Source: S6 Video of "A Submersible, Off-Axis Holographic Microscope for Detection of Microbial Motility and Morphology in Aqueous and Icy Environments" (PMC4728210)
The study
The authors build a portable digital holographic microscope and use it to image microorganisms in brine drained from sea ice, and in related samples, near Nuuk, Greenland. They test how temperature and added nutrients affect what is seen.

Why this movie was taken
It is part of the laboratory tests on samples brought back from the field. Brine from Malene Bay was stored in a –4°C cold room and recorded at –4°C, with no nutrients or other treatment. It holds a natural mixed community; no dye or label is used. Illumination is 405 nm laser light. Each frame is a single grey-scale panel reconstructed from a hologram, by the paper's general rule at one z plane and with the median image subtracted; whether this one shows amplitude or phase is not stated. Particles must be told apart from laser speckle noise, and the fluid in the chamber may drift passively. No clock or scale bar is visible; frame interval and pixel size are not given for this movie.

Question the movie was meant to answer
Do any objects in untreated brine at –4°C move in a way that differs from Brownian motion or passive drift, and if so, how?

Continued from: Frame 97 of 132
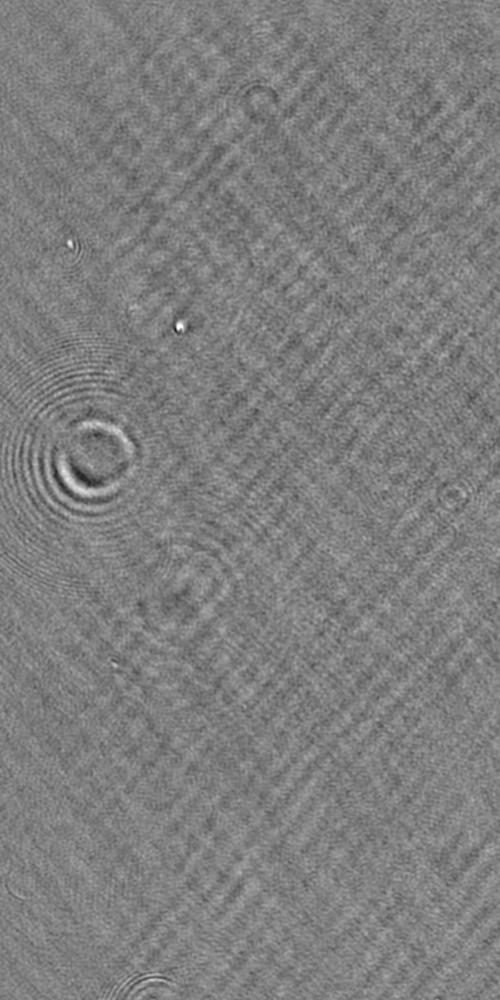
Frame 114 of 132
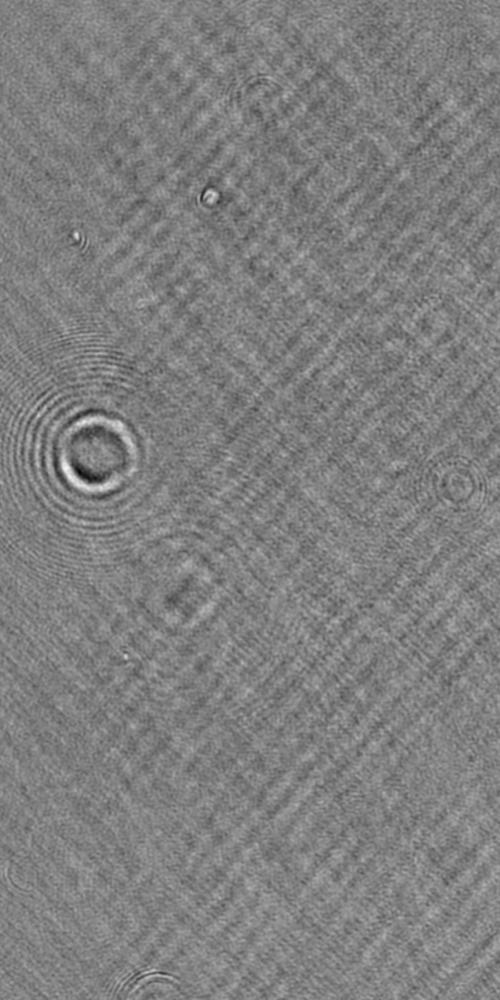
The swimming cell is still propelling itself, now past the compact particle, and its path bends rightward. It first heads almost straight away from the bottom edge, then leans steadily to the right. The compact particle, the fainter speck and the mid-right ring also creep right and in the cell's direction. Its sideways shift is a few times theirs and its advance is many times larger, so drift cannot account for either. A gradual bend without a stop fits continuous, probably flagellar, thrust with a slowly wandering or shallow helical heading.

The cell's pace is nearly even from one new image to the next; two exactly repeated images make some stretches look short.

The cell's image changes progressively from a compact bright spot to a larger, dark-rimmed ring, mostly from about frame 103 on. It is probably leaving the reconstructed plane, perhaps because its path tilts in depth, although body rotation could contribute; this is not growth. The mid-right ring sharpens but moves only as drift would carry it, so it is no swimmer.

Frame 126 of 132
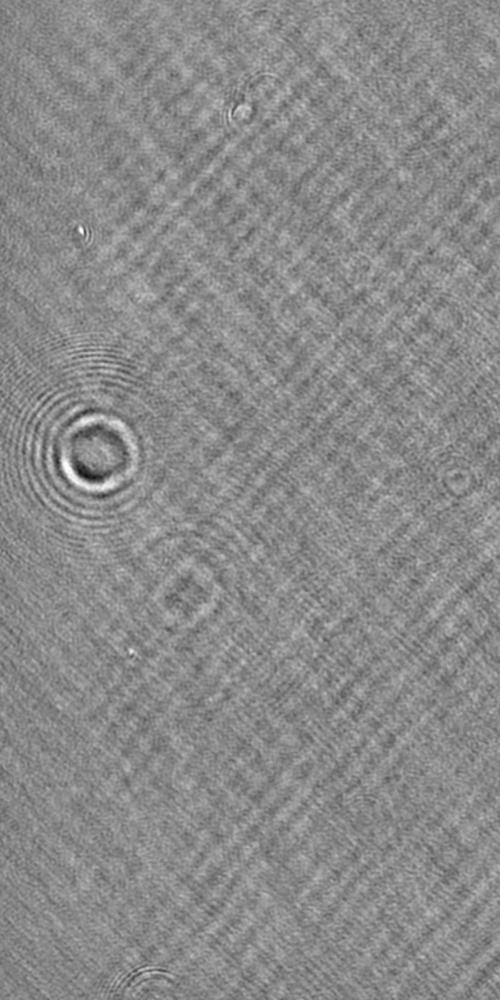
The cell that entered from the bottom edge is still swimming at –4°C, nearing the opposite edge with the rightward lean it took up last time. Its sideways shift is several times that of the compact particle and the fainter speck, and its total advance more than ten times theirs, so shared drift remains a small contribution. The lean holds through most of the interval and eases near the end, as a slowly wandering or shallow helical heading would, with no stop or reversal.

The cell's advances are nearly equal. The two stretches that look half as long, one at the start and one late, each contain an exactly repeated image, so they do not show a motor losing thrust.

The cell's image remains dark-rimmed and ends slightly broader and dimmer, probably through a modest change in depth. It now overlaps the upper ring, which shows no clear response, so they probably lie at different depths. No further swimmer appears.

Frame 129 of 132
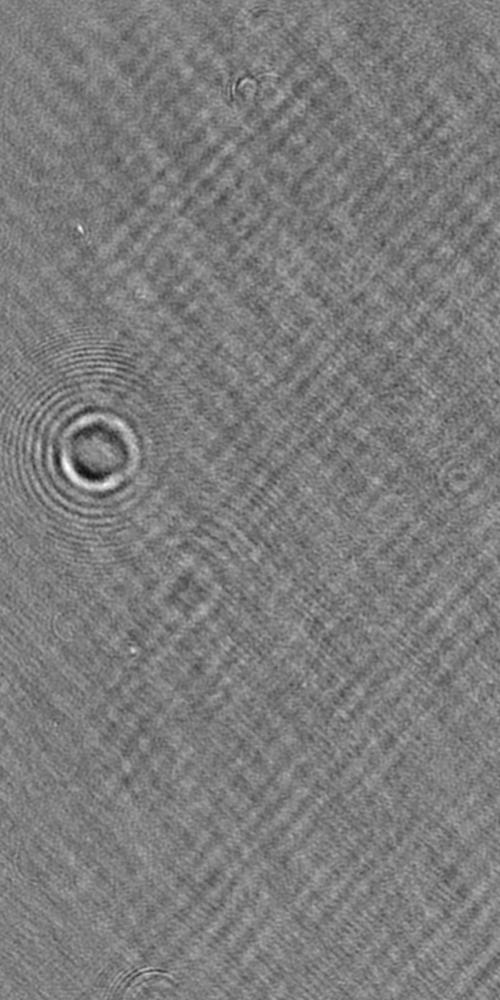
The cell that entered from the bottom edge is still swimming at –4°C. It takes three clear steps toward the opposite edge, the middle one perhaps slightly shorter, with no pause or reversal. The fainter speck and mid-right ring creep right and in the same direction, and the cell advances roughly ten times as far. Its rightward shift is now only slightly larger than theirs, so after allowing for drift its heading is nearly straight. The earlier rightward lean has therefore largely faded, as slow heading wander or a shallow helical path under continuous, probably flagellar, thrust could produce.

The cell's ring becomes less distinct, perhaps from a depth change or from overlap with the upper ring, which still shows no clear response.

The compact particle loses much of its side fringing and does not follow the rightward drift. Its tiny shift is compatible with Brownian jitter, rotation or a small depth change, not swimming. A faint ring that surfaces near the left edge leaves no track, so no further swimmer appears.

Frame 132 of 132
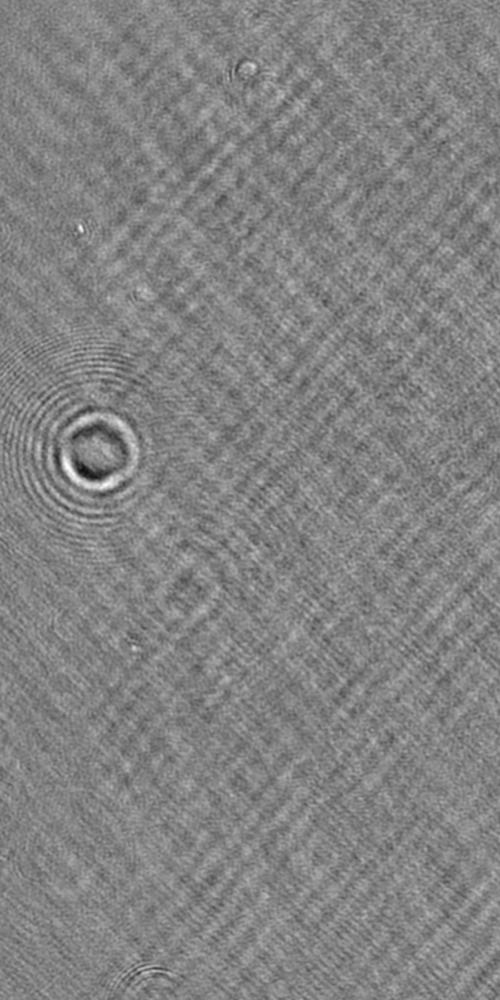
The cell that entered from the bottom edge is still swimming at –4°C as the recording ends. It heads almost straight toward the opposite edge, while the fainter speck only creeps the same way in slow drift. The cell makes two normal steps; the third interval holds an exactly repeated image, so it does not slow.

The cell has moved clear of the upper ring, which stays behind, and its own ring is distinct again. The blurring noted last time was therefore probably overlap rather than a depth change. The mid-right and left-edge rings sink into speckle without tracks.

Overall, this cell crosses nearly the whole field at a near-constant pace with a gently wandering heading and no reversal or tumble, unlike Brownian motion or shared drift. With the out-of-focus particle that ran off the upper edge early on, untreated brine holds two probable swimmers, presumably flagellated. Their identity is unknown, and the other particles could be resting cells or debris.

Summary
This sparse, unlabelled sea-ice community at –4°C is mostly passive, but it holds two probable swimmers. A microbe this small has almost no momentum, so sustained travel requires continuous thrust, presumably from flagella. The first swimmer is out of focus in the upper right: it hardly moves until frame 3, then runs up and outward, straightens, and leaves across the upper edge soon after frame 21. The second enters at the bottom edge at frames 11–12 and is near the opposite edge by frame 132. It leans left while advancing (frames 13–68), weaves near the middle of the field (74–97), bends right (about 97–126), then straightens. It covers about 0.9% of the field's long side per new image, within about 6% of that over each long stretch (30–45, 45–97, 97–132), so no lasting fatigue shows. Its brief halts are exactly repeated images (18 in the file), not pauses. Its image broadens around frames 54–68, sharpens again by 74–92, and becomes a dark-rimmed ring from about 103, probably as it moves in depth relative to the reconstructed plane.

The compact particle and fainter speck creep together in slow drift, about fifteen times slower than the second swimmer; the mid-right ring creeps the same way over the later half. The large particle shifts the same way but lags.

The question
Yes: two objects move in a way that neither Brownian motion nor shared drift readily explains. The cell from the bottom edge ends about 95% of its path length from its start, whereas a passive particle in the paper's Brownian-motion movie (S3) ends only about a quarter of its path length away. Between frames 30 and 132 it travels more than ten times as far as the drifting particles. It also moves leftward while they creep rightward (30–45), then turns right faster than they do (97–126). The upper-right particle covers about four of its ring widths at a similar pace while the ring beside it stays put. Neither track shows a reversal or abrupt tumble once under way.

The movie answers the question partly. The evidence is strong for the long track and good for the short, faint one. Both cells head broadly toward the same edge, so faster fluid at their depths, though unlikely, is not strictly excluded. Speed in real units, cell type and movement in depth cannot be measured here. A search for other steadily moving rings found no convincing further swimmer, but very faint ones could be missed.

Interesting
1. The long-tracked swimmer's heading bends left, then right, without a stop, and its focus comes and goes. This could be rotational Brownian wander, a shallow helix or steering. I am confident of the bends but not of their cause. Timed three-dimensional tracks of many cells, with and without a nutrient gradient, could separate these.

2. Only two particles clearly swim, though nothing was added to the brine. In related label-free field work, motility was generally low in samples collected below 4°C (PMC11902266). The others here might be resting cells, dead cells or debris, so the active fraction is unknown. Viability and DNA staining after recording, followed by gentle warming or nutrient addition, would test this. One field is weak evidence.

3. The large particle lags the drift, and its ring looks more even and closed by frame 132. It might be a cell or aggregate loosely held at a chamber wall, rotating or changing depth. The lag is fairly clear, but the changing ring could come partly from subtracting a median image from a nearly still object. Refocusing the unsubtracted holograms through depth would locate it relative to the walls, and a gentle imposed flow would test attachment.

